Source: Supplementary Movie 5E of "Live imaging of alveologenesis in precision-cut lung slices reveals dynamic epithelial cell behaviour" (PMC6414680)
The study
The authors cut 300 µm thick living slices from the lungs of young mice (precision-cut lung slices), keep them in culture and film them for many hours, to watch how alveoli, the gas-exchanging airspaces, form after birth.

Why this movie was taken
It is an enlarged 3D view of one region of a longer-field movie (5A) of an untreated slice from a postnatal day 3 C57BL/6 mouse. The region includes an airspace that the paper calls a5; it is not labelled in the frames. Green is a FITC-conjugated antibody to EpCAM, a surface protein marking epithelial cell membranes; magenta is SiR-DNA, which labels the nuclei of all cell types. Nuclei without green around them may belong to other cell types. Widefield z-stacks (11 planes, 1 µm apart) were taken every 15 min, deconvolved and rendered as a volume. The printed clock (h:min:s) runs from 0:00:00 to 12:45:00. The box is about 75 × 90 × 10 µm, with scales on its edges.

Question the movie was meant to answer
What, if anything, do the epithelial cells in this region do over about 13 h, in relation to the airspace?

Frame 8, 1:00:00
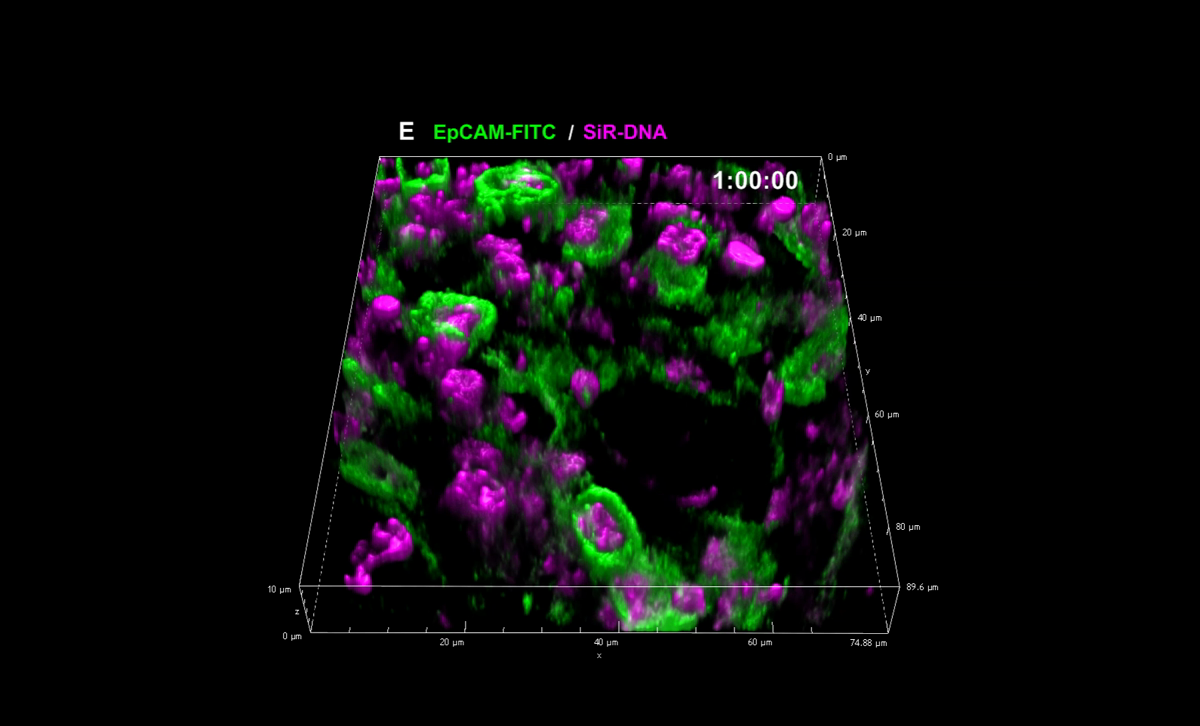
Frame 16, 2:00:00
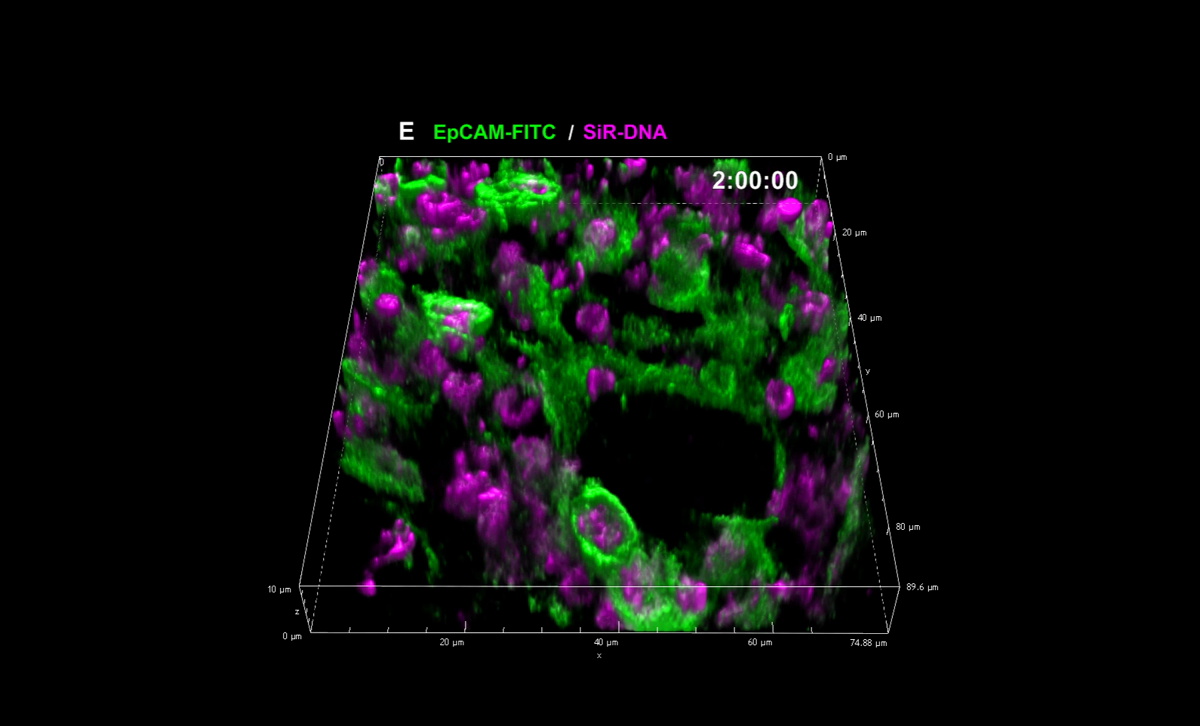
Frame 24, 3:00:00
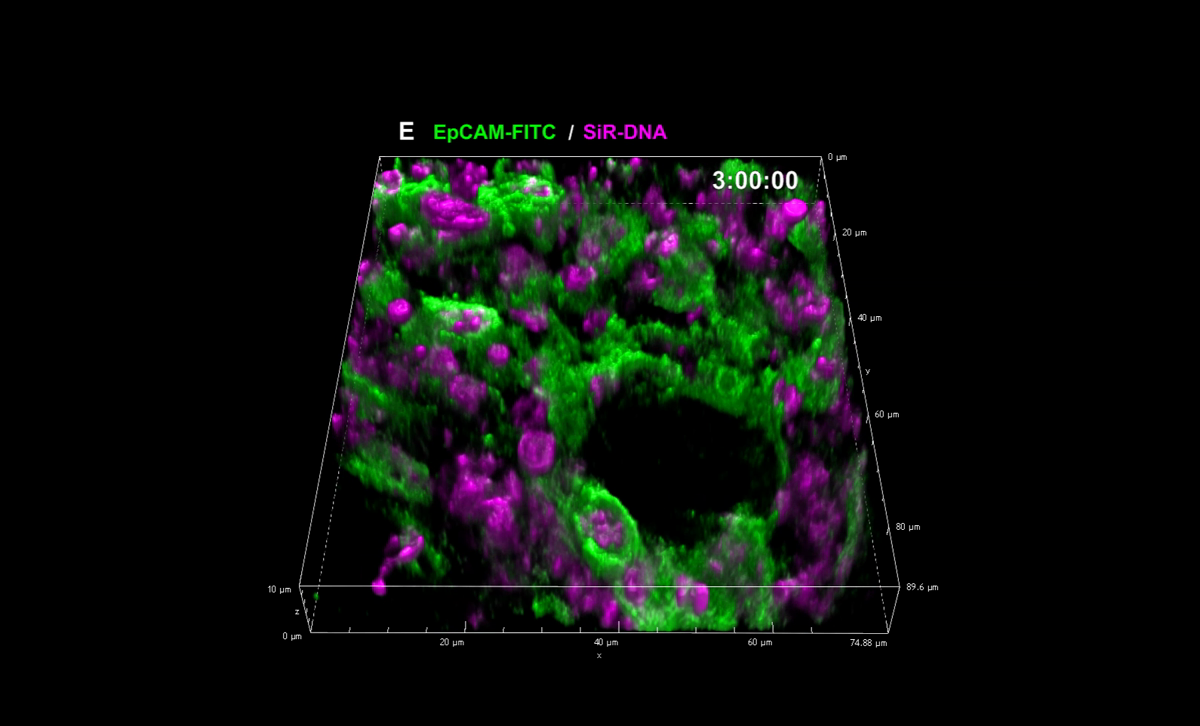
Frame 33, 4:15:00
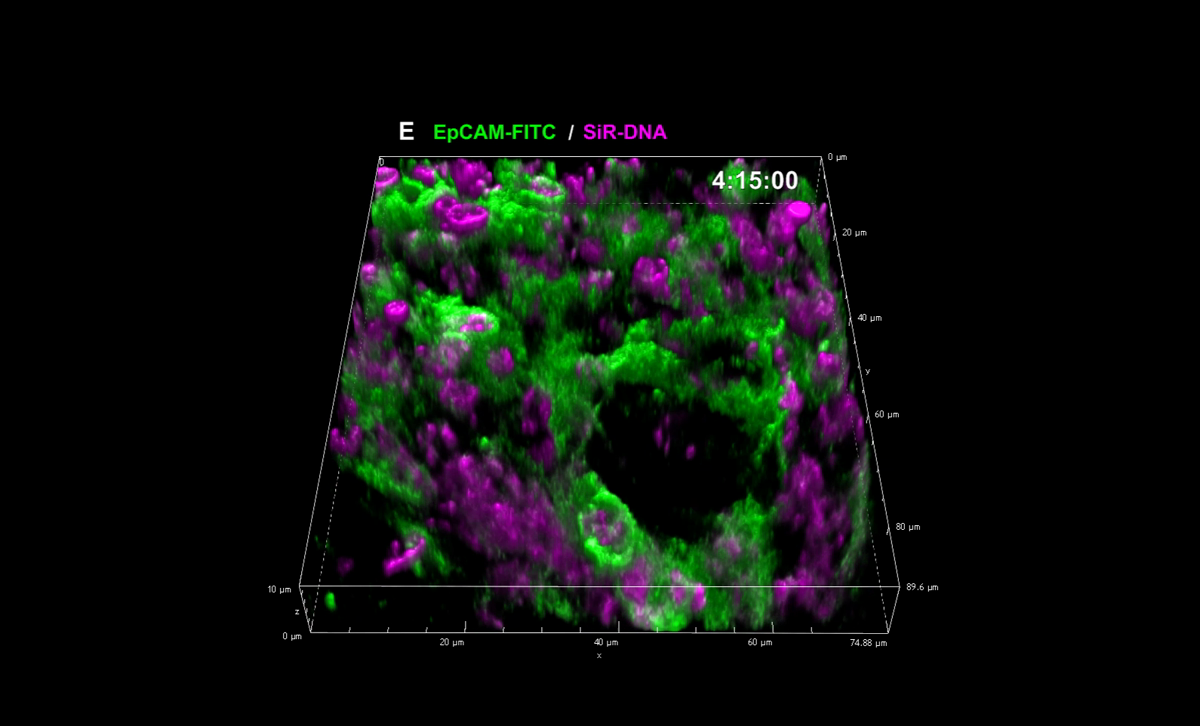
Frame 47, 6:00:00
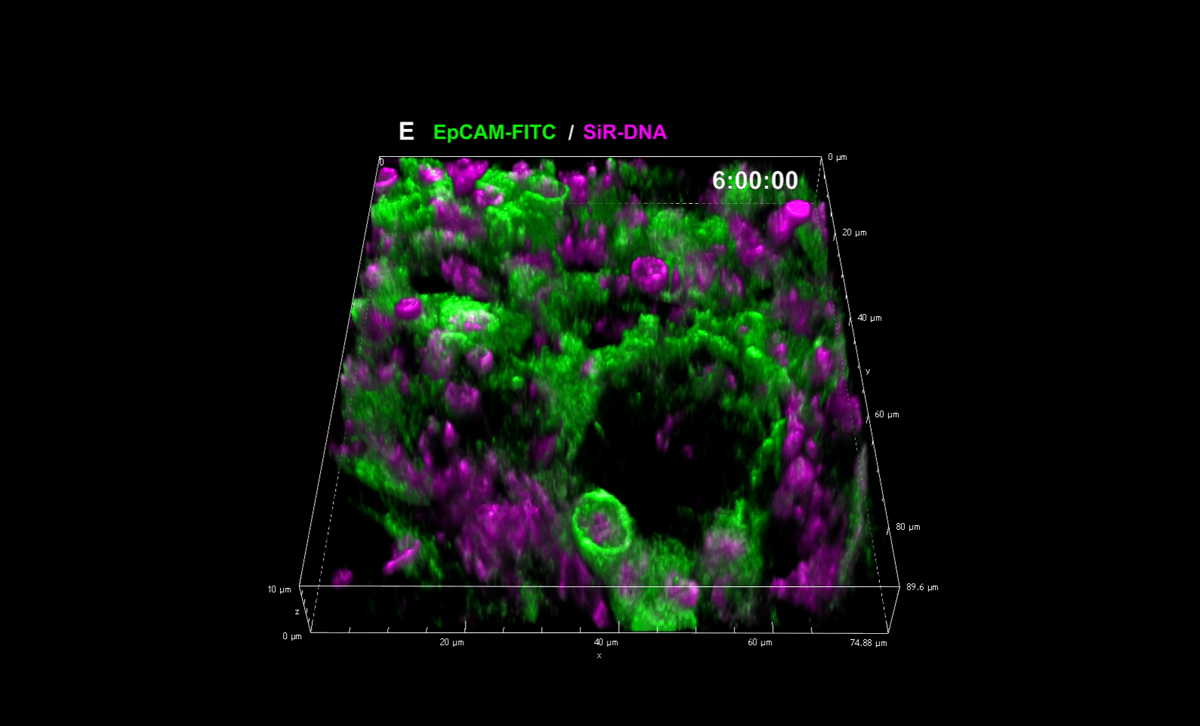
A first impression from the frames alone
Epithelium bridges an initially open side of the airspace within about 2 h, and the bridge persists. Seen: a thin EpCAM process leaves the left-flank patch by 0:15, widens into a veil by 1:00, islands fill the gap by 1:15 to 1:30, and one strip spans it by 2:00. The lining persists in some form to the end. The wider-field movie of this slice argues against a whole-stack shift or general antibody loading. Inference: thin epithelial cells extend along a pre-existing wall and outline the airspace while the compact cell bodies stay put. Another possibility is that epithelium is re-covering an edge opened when the slice was cut. A sloping wall entering the 10 µm volume locally could also produce islands that later join.

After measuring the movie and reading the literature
Airspace lining appears early; probably unmasked, not built
An epithelial strip does appear along the upper side of one lung airspace within two hours, but about half of the airspaces in the same slice and nearly all in one slice treated to suppress cell movement gain outline over the same kind of period while the stain is still in the medium, so the wall more likely became visible than was built.

The deciding test, raw planes just outside the volume at 0:00, cannot be run from this movie. What follows is a weighing of indirect evidence about one strip at one airspace.

The strip is real in the pixels. Along the upper side of airspace a5, EpCAM coverage rises from about 0.3 to 0.9 between 0:30 and 2:00, the largest gap shrinks from 84 to 25 pixels, then to 9 at 2:15, and a lining remains to the end. The left-flank process is already partly there at 0:00.

Whether cells crossed a bare side is another matter. I think it more likely, about 0.65, that an existing wall became visible. In the same slice 7 of 15 airspaces (5 of 12 by a second outline) gain border signal by about two hours, but 5 (or 2) lose it. One of those walls, a3/a4, looks bare from the front at the start yet is nearly half lit from behind. In the one cytochalasin D movie, 17 of 23 (or 15 of 15) airspaces gain outline, although the authors report reduced migration there. Reduced is not abolished. EpCAM antibody and SiR-DNA stayed in the medium and a weight pressed on the slice, so late labelling and settling are both available causes.

Several results go against me. The two DMSO panels show hardly any gain, 2 of 14 and 0 of 26 airspaces, and one mostly loses signal. So labelling is not a universal rise; but nor does the gain follow motility. In the source slice, gain on the right and loss on the left argue against uniform labelling and suit tilt or settling. Yet puncta in the tilted view shift less than a pixel to 2:00, where one micrometre of depth should give nearly eight, a weak test for blurred or clipped objects. The strip brightens from left to right at a high threshold, though not at lower ones. The a5 right wall fills later. True extension therefore keeps about 0.25.

The paper shows this strip in Fig. 3c, absent at 0 h and present at 3 h, and reads it as migration; a reviewer worried about focus shifts. Supplementary Fig. 3 places imaging in a central core, which makes a cut edge unlikely. The nearest independent work, with genetic reporters, puts epithelial flattening at about 42 h.

What is left as new is small: the timing, and a caution, from this slice and one cytochalasin D movie, that early EpCAM gain alone does not show migration.

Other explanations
1. Thin epithelial cells truly extend along a pre-existing wall: about 0.25. For: process from the left patch, left-to-right brightening at high threshold, persistence, only about half of airspaces in the slice gain, DMSO slices mostly do not. Against: islands in the middle, nearly synchronous first appearance, speed, strong gain under cytochalasin D. Cell identity and continuity of any one cell untested.
2. Z entry by settling or tilt alone: about 0.35, counted inside the best explanation. For: left-right gradient of loss and gain, nuclear turnover, band widening upward on screen, new cells at the reverse face. Against: 1 um of z should move objects about 7.7 px on screen (estimate from the box), yet cumulative median shift to t8 is -0.3 px (green) and +0.6 px (nuclei). Weak test: blurred or clipped objects would not show it.
3. Continued antibody labelling alone: about 0.3, counted inside the best explanation. For: antibody in medium, near-uniform gain in cytochalasin D. Against: DMSO 15A falls; 5A loses on the left; nuclei change too, though SiR-DNA was also in the medium.
4. Re-covering of a cut edge: about 0.05. Methods and Supplementary Fig. 3 say stacks came from a central core; depth of this stack not given.
5. Loss of nuclei hiding the strip, or other: about 0.05. Few small nuclei there.

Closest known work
PMC6414680 (source, opened): Fig. 3c shows this strip, read as migration; left as new is only the finer timing (0:30-2:15) and the count showing similar gains elsewhere and under cytochalasin D.
PMC11949025 (Negretti 2025, passages read): nearest independent work. Live lung slices with genetic membrane reporters, P5 onward; epithelial flattening estimated at about 42 h and asynchronous across tissue; Ager-traced AT1 cells moved very little over 48 h. Same: thin epithelium filmed in slices. Differs: genetic label rather than antibody, and much slower than the 1-2 h here.
PMC7217702: seen in search results only, not opened.

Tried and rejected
- Claim of a slice-wide synchronous event: narrowed. Only 7 of 15 (or 5 of 12) airspaces in 5A gain >0.10, and 5 (or 2) lose.
- Claim that controls behave the same: rejected. DMSO 14A 2 of 14 (1 of 7), DMSO 15A 0 of 26 (0 of 28) gain >0.10.
- Late-reference and early-reference outlines can bias the count; both are given and agree in direction.
- Drift by tiles and puncta: no consistent shift, insensitive to objects spanning the stack.
- Front test: depends on threshold.
- Decorrelation over 1 h: nuclei in 5A 0.84-0.85 early against 0.88-0.89 mid, similar dips late; weak.
- Left airspace arc in 5A fell 0.87 to 0.69: against a display-gain change and against uniform labelling.
- Cytochalasin lower-right wall: only 0.50 to 0.61 by the 11th step.
- First tracking script returned nothing, rerun as a check.

